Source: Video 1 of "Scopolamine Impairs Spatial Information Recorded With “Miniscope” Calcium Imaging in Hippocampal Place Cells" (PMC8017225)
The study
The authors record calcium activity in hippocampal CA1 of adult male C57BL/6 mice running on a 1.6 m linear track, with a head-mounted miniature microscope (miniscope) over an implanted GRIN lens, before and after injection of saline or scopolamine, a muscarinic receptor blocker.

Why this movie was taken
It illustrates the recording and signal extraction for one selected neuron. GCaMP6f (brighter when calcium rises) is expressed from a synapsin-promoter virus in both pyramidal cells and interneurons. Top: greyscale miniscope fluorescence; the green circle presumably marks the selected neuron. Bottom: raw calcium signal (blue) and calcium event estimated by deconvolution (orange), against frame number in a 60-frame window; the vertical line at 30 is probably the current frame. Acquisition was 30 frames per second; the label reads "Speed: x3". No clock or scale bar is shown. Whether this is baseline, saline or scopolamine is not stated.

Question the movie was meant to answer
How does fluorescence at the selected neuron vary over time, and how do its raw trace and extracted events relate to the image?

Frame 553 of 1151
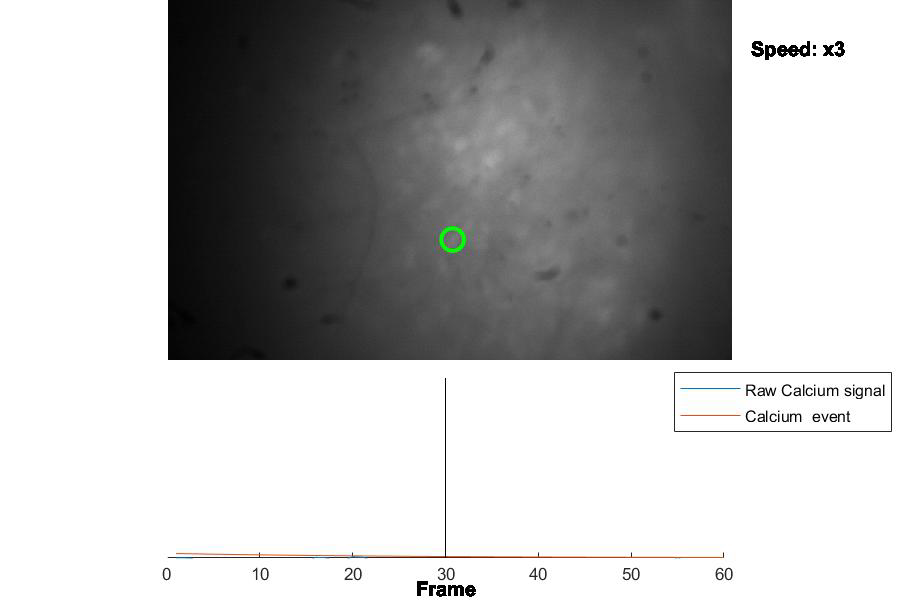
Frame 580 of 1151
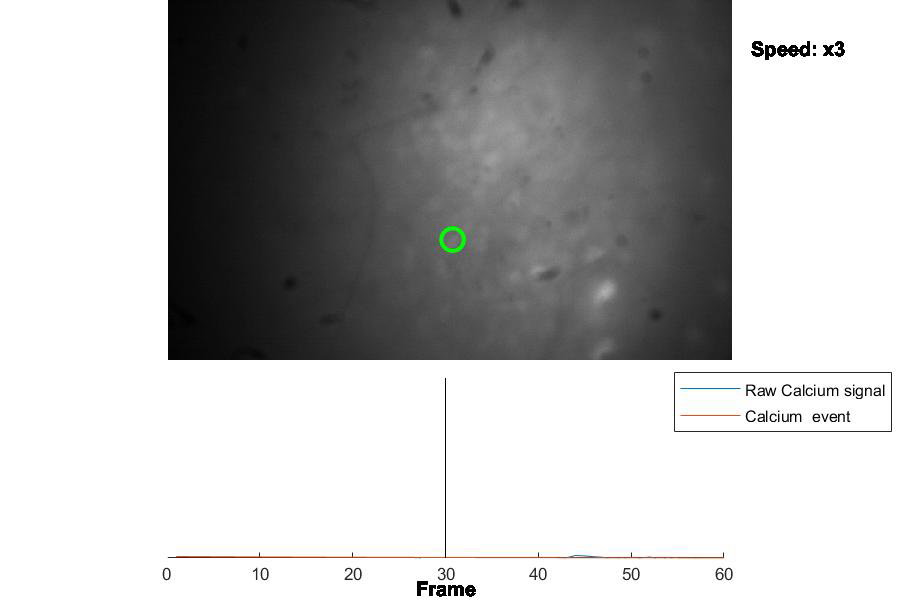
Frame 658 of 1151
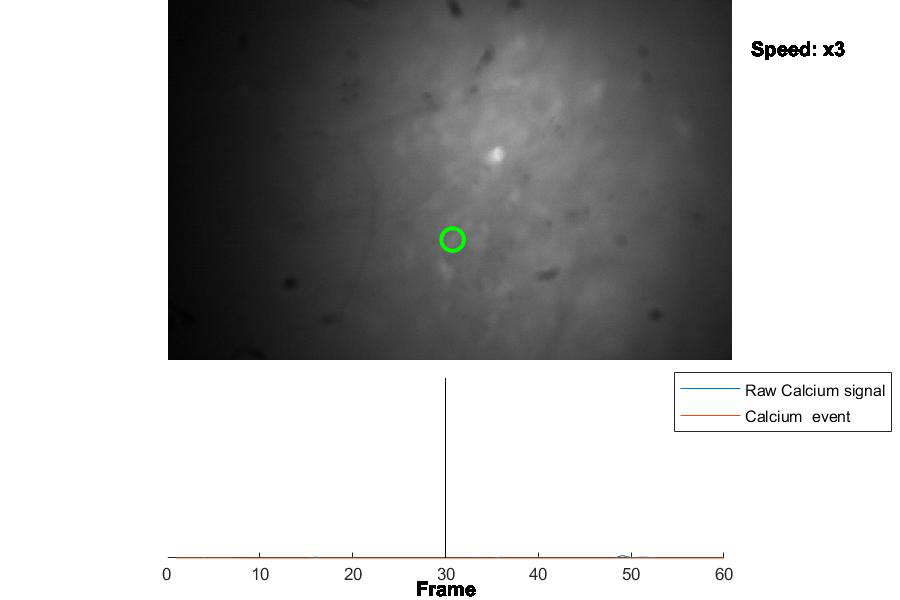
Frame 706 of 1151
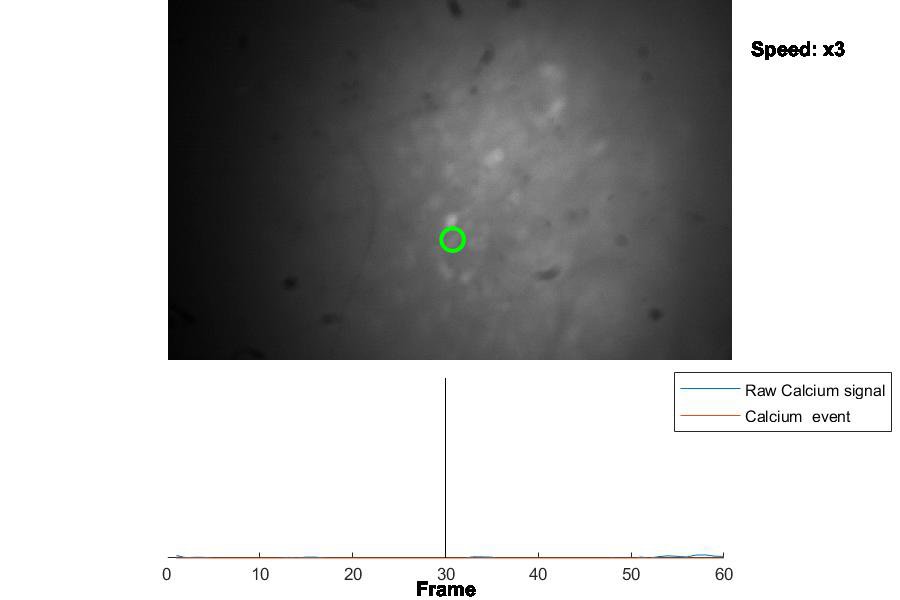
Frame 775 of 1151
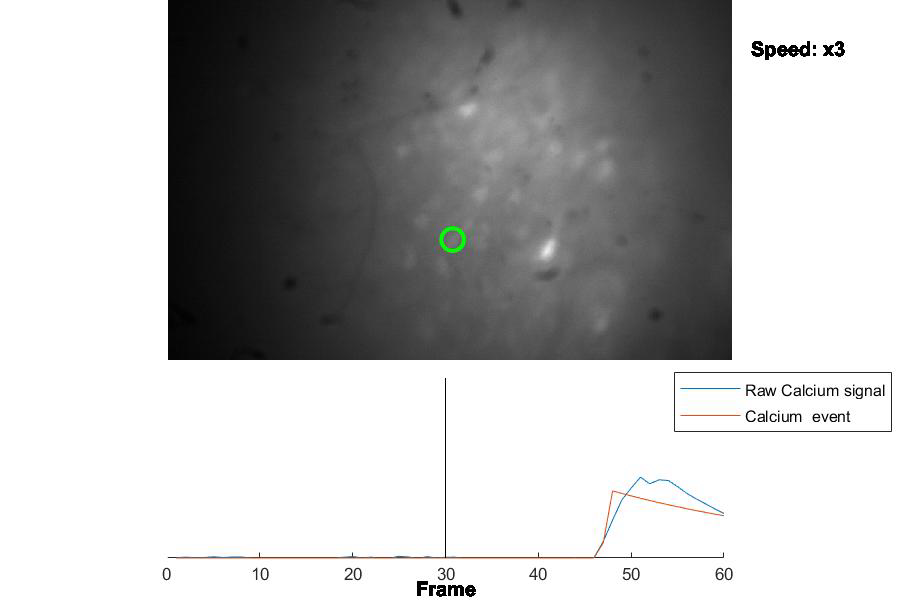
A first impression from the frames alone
One patch repeatedly ignites: locally around 553-600, then as a spreading flare from about 1095. Seen: the bright soma and glow at 553-591, the pair lit at 1047-1051, the smouldering patch at 1084 and the core of the 1117 flare all lie at or within about one or two soma diameters of the same place. Weaker signal appears near it at 775-788 and 854. A pair of cells beside it was lit at 132-145, just before the first front appeared in focus there. The outcome is graded: around 580 activity stays local and dies, whereas after 1047 it weakens, regrows for about 50 frames and then spreads. Established: focal hyperexcitable sites can seed aberrant calcium waves or epileptiform activity. Inference: this may be an initiation site with a threshold for spread. The notes treated 580 and 1095 as separate events.

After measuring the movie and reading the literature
Brain calcium flare has no proven repeat igniter
Two waves of bright calcium signal cross the imaged mouse hippocampus, but the patch suspected of repeatedly starting them lit different cells on different occasions, did not visibly start the first wave, and was only one of several places where the second began.

The stronger claim, that one patch repeatedly ignites and sometimes crosses a threshold, did not survive testing: 1 of 2 visible waves began in a region including the patch, and one flare cannot show a threshold. Local activity near the lower right of this CA1 field does recur, and a large flare does later grow there.

Time can be recovered although the movie has no clock. The selected neuron's transients peak at frames 185, 459, 799 and 1041 and appear in Fig. 1F at about 53, 80, 115 and 139 s. One frame is about 0.1 s, so the 575 event precedes the flare by about 52 s and the 1049 pair by 4-5 s.

Dark landmarks move about 1 px or less, so cell identity can be tested. Along the line joining the two cells of the 1049 pair, the 575 event is one peak lying between them: an overlapping but different source. The 779 and 857 signals sit elsewhere. The main 1049 cell does coincide with the flare's brightest core. The stated refutation is met for 575 but not for 1049.

Near-coincidence is cheap here. Of 62 strong local events, 40% had another within 15 px at a different time. Of 32 events at least as strong as the main 1049 cell, only that one was followed by spread. A strong event falls inside the flare-start footprint in 14% of quiet 5 s windows, so the pair could be chance. In its favour, it is the only strong activity of the last 7-10 s that lies in that footprint.

Nor is the patch a shared origin. The first wave was visible at the right and lower-right margin first and reached the patch at about 137-150, although a few nearby cells were lit at 125-139. The second began at several places: from about 1071 an arc 30-60 px to the right brightened while the patch was lit, and the largest bright area at 1093 lay on the arc. Both then climbed together in absolute grey levels.

Inference: these are probably the known microwaves of synapsin-AAV indicator expression (PMC11265795); this study used such a virus at 2.2e13 GC/ml. Against that, with an assumed scale, my waves are faster and the flare smaller than published, and GCaMP6f was not among the CA1 cases listed. The cause is untested, and seizure is not excluded. The source paper does not mention the waves (Figs 1, 2, 5, 7 opened). What remains is one possible precursor to one wave.

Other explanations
(1) A fixed hyperexcitable initiation site with a threshold. For: the 1049 pair lies at the flare core 4-5 s before spread; (415,312) lights next; cells at (411.5,313) and (432,326) were lit at 131-139. Against: only 1 of 2 waves; different source at 575; several simultaneous loci at 1071-1093; 31 of 32 equally strong events did not spread, so amplitude gives no threshold. A threshold needs repeated trials at one site and cannot be tested on one flare. About 8%.

(2) How the second wave starts: the 1067-1089 activity is early patchy recruitment over a broad region, or the visible top of a source below focus, rather than a trigger. Compatible with the best explanation; about 60% for the start itself. Depth cannot be tested in one plane.

(3) Seizure or spreading depolarisation. Against: local extent, and the first wave is back near baseline by about 250-290 with sparse firing continuing. Not excluded without LFP. About 10%.

(4) Motion, focus or display artefact. Against: stable landmarks, no repeated frames, soma-sized local signals. Brief whole-field dips (about 661, 973) do not coincide with these events. About 3%.

(5) Place-cell firing for 575 and 1049. Plausible and not testable, as position is not shown.

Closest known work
Nearest, opened in part: PMC11265795, aberrant CA1 Ca2+ microwaves after synapsin-AAV indicator expression: 200-300 um, 5-25 um/s, titre-dependent, seen from about 4 weeks. Same: region, promoter, high titre, confined travelling recruitment of neighbours. Differs: two-photon, other indicators in CA1, slower and somewhat larger waves. No fixed initiation site or threshold in the passages I read. What is left as new: an unreported instance with GCaMP6f in one published miniscope place-cell movie, and one multifocal start.

PMC4770289, opened in part: CA1 miniscope imaging after kainate shows an intense spreading calcium wave. Same: one-photon, freely behaving, CA1. Differs: proconvulsant, 218% global rise.

PMC5604087, abstract only: epileptiform events in GCaMP6 transgenic cortex. PMC5550430, abstract only: drug-induced V1 seizures start as standing waves.

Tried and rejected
Tests that came out against the claim: same cells (landmark check, Gaussian fits, footprint correlation, line profiles); unusual event rate at the core; common origin of both waves (onset maps); amplitude threshold (1 of 32); chance of a precursor in the flare-start footprint (14% of 5 s windows). One count favours the patch: of the 9 strong events at 990-1062, 2 (the pair) fall inside the flare-start footprint, which covers 4% of the active area; but they are one paired event, and the footprint was chosen after the fact. At the lower detection threshold only 9% of random points match the core's event count within 15 px, though 30% of event sites do.

Tests needed but impossible here: more flares, a longer registered recording, LFP, histology, depth, animal position.

Discarded measurements: the automatic earliest-pixel list for the flare picked unrelated decaying cells; front fits with low R (wave 1 at x=480; flare at x=420, 440). Literature searches found no recurrent microwave initiation site.

